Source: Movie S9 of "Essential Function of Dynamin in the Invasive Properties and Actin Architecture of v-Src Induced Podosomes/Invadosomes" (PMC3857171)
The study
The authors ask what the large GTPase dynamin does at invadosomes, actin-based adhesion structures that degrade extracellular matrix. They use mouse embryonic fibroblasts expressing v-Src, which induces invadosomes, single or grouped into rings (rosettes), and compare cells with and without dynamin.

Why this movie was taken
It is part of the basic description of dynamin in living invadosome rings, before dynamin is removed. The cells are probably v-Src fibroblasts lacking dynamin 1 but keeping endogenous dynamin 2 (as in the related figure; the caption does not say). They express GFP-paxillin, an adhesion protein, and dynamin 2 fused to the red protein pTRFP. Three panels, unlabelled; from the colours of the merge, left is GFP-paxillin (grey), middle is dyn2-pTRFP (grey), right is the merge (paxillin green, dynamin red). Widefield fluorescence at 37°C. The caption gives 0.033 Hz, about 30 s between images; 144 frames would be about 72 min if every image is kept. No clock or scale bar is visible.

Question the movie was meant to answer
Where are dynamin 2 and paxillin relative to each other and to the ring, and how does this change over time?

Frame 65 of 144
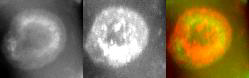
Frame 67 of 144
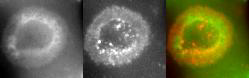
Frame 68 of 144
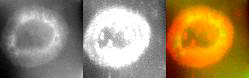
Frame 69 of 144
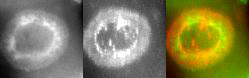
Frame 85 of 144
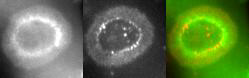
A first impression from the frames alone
Inner dynamin 2 bursts recur on one flank roughly every 6-9 minutes, as if paced. Seen: a dense dynamin 2 mass or thick arc occupies the lower or lower-right inner edge around frames 65-66, 78-82, 94, 110-111, 127-128 and 144. Between them it is a thin line or nearly absent (frames 85-86, 131-132). The later recurrences are about 16-17 images apart, near 8 min at the stated 30 s interval; the first gap is shorter. The notes describe rounds of invasion but not a roughly constant period in one sector. Inference: the inner edge may be an excitable or oscillating actin-membrane system with a refractory time, with dynamin 2 as its readout. In other work, cortical actin waves and podosome cores show cyclic assembly, usually faster than this. Caveats: one rosette, few cycles, and gain changes that inflate some peaks (for example near frames 99-103).

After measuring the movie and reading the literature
One dynamin ring repeatedly contracts and re-expands
In one adhesion ring of one mouse cell, dynamin does not pulse on one side as first thought; the whole ring draws inward and spreads out again about every 15 images (roughly 7 minutes if the stated timing holds), six times in a row, but this was not found in three other rings measured.

An invadosome rosette is usually pictured as a ring that grows outward, building at its outer edge and dismantling at its inner edge. The first reader saw dynamin 2 gather repeatedly on the lower-right inner edge and proposed a local clock. I found no support for a clock on that flank, and the rhythm I did find was not seen in 0 of 3 other rings measured.

The bright masses are visible at the listed frames, but display gain swings several-fold. After normalising to the outer band, the flank clearly exceeds its own median at 2 of 6 claimed frames, its intervals are irregular, and its autocorrelation is no better than red noise (p=0.49). This meets the reader's own refutation criterion.

What recurs is a movement of the whole ring. Dynamin pulls inward, puncta fill the interior, and the ring spreads out again. The gain-independent radius is smallest at frames 63, 77, 91, 107, 122 and 136: 6 contractions, 14-16 frames apart, about 7 minutes if the caption rate is right. This survives clipping, detrending and correction for brightness and sharpness, and the thresholded outline agrees. Paxillin, measured from its own channel and centre, has the same 15-frame lag (p=0.026 and 0.03), though its ridge is clearly smaller at only 4 of 6 contractions. At 3 of 6, paxillin stays outside the retracted dynamin on the left. The reader's frames follow each contraction by 2.5-8 images, so they probably caught re-expansion.

Several results count against a general or paced rhythm. This is one rosette. Frames 22-60 show no cycle, the whole movie gives p=0.09 and the final 61 frames p=0.07. Edge-based area and quadrant puncta are not significantly periodic. The same test detects the rhythm in 13 of 15 61-frame windows of this movie, so the short negative movies have some weight. P values are uncorrected, and I chose the radius after the flank test failed. The mechanism is untested: actin, myosin and perturbation are absent here.

The source paper describes inner-rim dynamin and treadmilling, with one line profile and no time trace; Figure S1, cited beside this movie, has no dynamin-paxillin data. The nearest opened result is podosomes in immune-cell clusters oscillating every 5-8 minutes; Src rosettes divide at a median of 78 minutes. What remains new is one whole rosette contracting and re-expanding on the podosome time scale. The next test is the same radius trace in many rosettes with an actin marker and fixed exposure.

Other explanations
1. Real but irregular remodelling that happens to look regular. For: 1 rosette, 5 intervals, window dependence, 0 of 3 other movies. Against: CV 6%, p about 0.001 in 56-144, and 13 of 15 overlapping 61-frame windows at p<0.05 (windows overlap, so not independent). 0.25.
2. Display gain or saturation. For: panel median swings several-fold, 26% of pixels clip at frame 68. Against: ratio and radius measures cancel gain, common clipping keeps the rhythm, raw brightness is not periodic at 15 (p=0.34). 0.05 for the contraction, about 0.5 for the look of the flank bursts.
3. Focus drift. For: paxillin sharpness correlates -0.43 with contraction, -0.60 with paxillin filling. Against: the dynamin rhythm survives regressing out sharpness; puncta stay sharp in contracted frames such as 63 and 75. The paxillin measures were not regressed. 0.08.
4. Flank-specific oscillator (original claim). Against: p=0.24-0.74 in that flank, upper-left as periodic. 0.05.
5. Dorsal-ruffle-like contraction over the rosette. For: contraction with interior puncta. Against: repeats at one site while paxillin persists. No dorsal data, so untested. 0.1.
6. Caption rate wrong. Fig. 1B times have 30 s resolution while Movie S2 is captioned 0.016 Hz. Affects minutes, not frames.

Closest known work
NEAREST, opened (passages): PMC10202956. Individual podosomes in immune-cell clusters oscillate with mean period 5-8 min and wave-like coordination. Same: time scale, adhesive actin structure. Differs: single cores in dendritic-cell clusters, not a whole v-Src rosette contracting with dynamin; rosette patterns are left for future study. What is left as new: one whole rosette contracting and re-expanding six times at that time scale, with dynamin and paxillin.
Also opened (passages): PMC5765046, Src-fibroblast rosettes divide by polarised myosin II contractility, median 78 min between fissions; same structure, other time scale and outcome. PMC5481797, dorsal ruffle rings expand, reverse and contract, and pinned fronts oscillate; dorsal. PMC3206032, ventral actin waves followed by paxillin then integrin; said to be distinct from podosomes, and Dynasore did not change wave frequency.
Abstract openings only: PMC5802837 (podosome oscillation), PMC4370635 (ARF6 rosettes expanding as waves).
Seven searches found no report of a whole-rosette contraction period; the search covers titles and abstracts of open papers only.

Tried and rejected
Rejected: a lower-right clock (sector kymographs, flank share, puncta energy). Rejected as full causes: gain, saturation, sharpness, duplicated frames. The first kymograph scaled with the moving outline, so I rechecked with a smoothed centre and radius of gyration.
Power: the same test detects the rhythm (p<0.05) in 13 of 15 61-frame windows of this movie starting at frames 56-84; the last two windows fail (0.065, 0.10). So the negatives in S10 (61 frames) and S2 (56) have weight, though those rings differ in size, completeness and image quality. S10's dynamin in/out ratio had peaks at 7, 20, 35, 45, 56 (intervals 13, 15, 10, 11) but p=0.50. S2 actin radius: lag 25, p=0.08.
Limits: p values are uncorrected for about 20 measures; the null is red noise only; the radius measure was chosen after the sector test failed; the 56-144 window extends the reader's 65-144, which gives p=0.0085.
Needed but impossible here: many rosettes at fixed exposure, an actin marker in the same ring, myosin or Arp2/3 inhibition.

